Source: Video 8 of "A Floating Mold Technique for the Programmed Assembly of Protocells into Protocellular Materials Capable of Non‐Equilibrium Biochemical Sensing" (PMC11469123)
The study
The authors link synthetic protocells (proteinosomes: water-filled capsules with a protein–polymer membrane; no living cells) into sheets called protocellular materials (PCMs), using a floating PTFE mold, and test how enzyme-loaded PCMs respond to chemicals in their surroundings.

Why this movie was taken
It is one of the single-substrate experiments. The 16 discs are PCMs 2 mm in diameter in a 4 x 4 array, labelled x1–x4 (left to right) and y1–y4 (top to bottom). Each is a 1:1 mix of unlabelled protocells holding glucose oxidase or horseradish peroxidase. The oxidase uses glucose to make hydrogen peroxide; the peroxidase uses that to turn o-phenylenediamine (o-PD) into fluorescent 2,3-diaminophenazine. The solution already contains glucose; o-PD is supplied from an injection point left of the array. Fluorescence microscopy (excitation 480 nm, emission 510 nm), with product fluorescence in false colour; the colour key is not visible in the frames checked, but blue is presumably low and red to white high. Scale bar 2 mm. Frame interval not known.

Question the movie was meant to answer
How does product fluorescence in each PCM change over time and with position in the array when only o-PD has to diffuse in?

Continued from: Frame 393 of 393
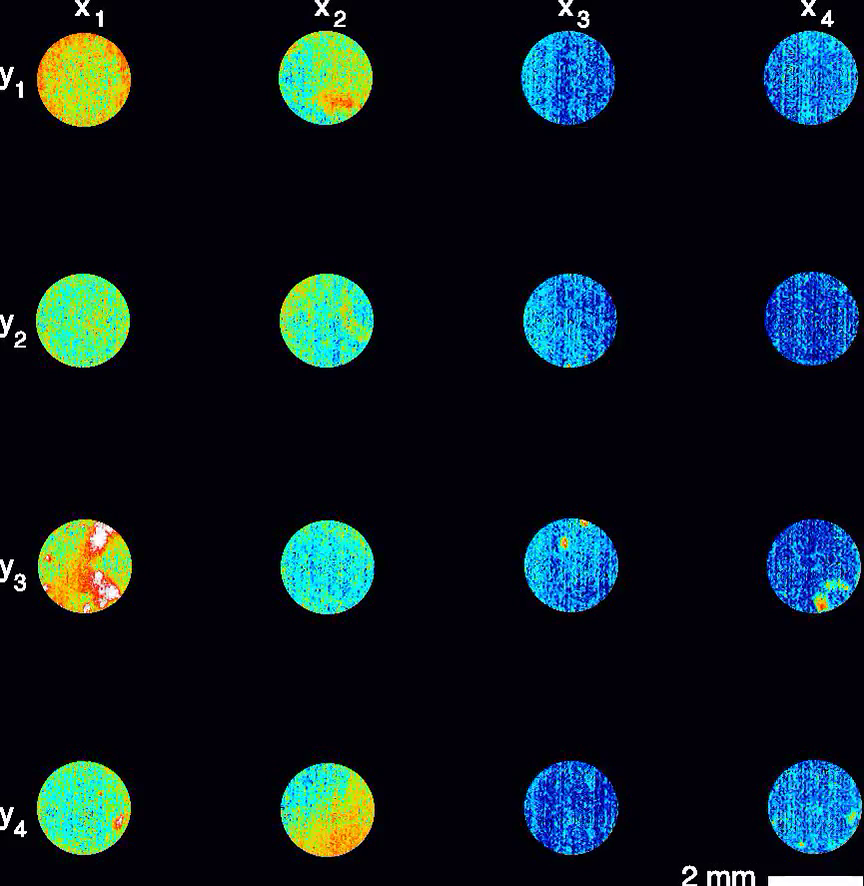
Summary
The PCMs are sheets of linked, non-living protocells. Glucose oxidase capsules make hydrogen peroxide from glucose already in the solution, and neighbouring peroxidase capsules use it to oxidise incoming o-PD to fluorescent 2,3-diaminophenazine. The real frame interval is unknown, so times are frame numbers. All discs share a flicker between brighter and dimmer frames; after allowing for it, x4 stays flat and can serve as the reference.

At frame 1 most discs are at baseline, apart from fixed patches. In x1, the middle rows switch on by about frame 7 and the outer rows by about frame 20. In x2, the middle rows follow from about frame 45, then x2y1, then x2y4, which is active almost throughout by frame 182. In x3, faint rises begin at the source-facing edges, in x3y2 from about frame 170 and in x3y1 and x3y3 from about frames 190–200. By frame 393, x3y2 and x3y3 are weakly raised, x3y1 about half as much, and x3y4 barely.

Each responding column later fades. Column x1 peaks between about frames 87 and 145, and x2 between about frames 190 and 245. On the uncalibrated colour scale, x1y2 and x1y4 then lose over 40% of their rise by frame 393, and x1y1 about a quarter. Column x4 shows no general turnover, although a patch in x4y3 brightens.

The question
The movie answers this partly. With only o-PD diffusing in, onset follows distance from the source, middle rows first, and product enters discs from the source-facing side. At frame 186 output falls from x1 to x2, with x3 and x4 at or near background. By frame 393 that order has broken down, with x1y2 close to x2y2 and x1y4 below x2y1 and x2y4, so position predicts onset better than late output.

The uncalibrated colours, flicker and unknown interval prevent rates. Dilution and upstream consumption of o-PD cannot be separated. Position alone does not silence x4: in the companion array with o-PD everywhere and glucose diffusing in (Video S9), all sixteen discs respond. Loss of peroxidase activity while x3 and x4 wait in peroxide is a further possibility, since peroxide inactivates the enzyme and an external reducing substrate protects it (PMC10435507).

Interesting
First, x1 rises and then fades while x4 stays flat, so lamp drift is not the cause. A passing pulse of o-PD is not required either: in the array without a diffusion front (Video S7), reacting discs also peak and fade. Escape, bleaching or further oxidation of the product, with falling synthesis, remain open. Sparse illumination and product-loaded PCMs without enzymes would distinguish these.

Second, x2y1 and x2y4 reach higher signals than the earlier x2y2 and x2y3, and both reverse their internal gradients. In x2y4 the first-reached corner fades from about frame 160 while the opposite side gains until about frame 310 and then holds. Near-side loss is therefore seen directly; a boost from peroxide stored before o-PD arrived is a guess, and peroxidase inactivation would work against it. Delaying o-PD, adding catalase and swapping discs would test storage and loading.

Third, patches in x1y3 persist and later brighten while the surrounding disc fades, a new bright focus appears at its source-facing edge after about frame 310, and small spots remain in x1y4. Denser protocells may make or retain more product; trapped or precipitated product is possible. Confocal thickness maps and labelled enzymes would test it.

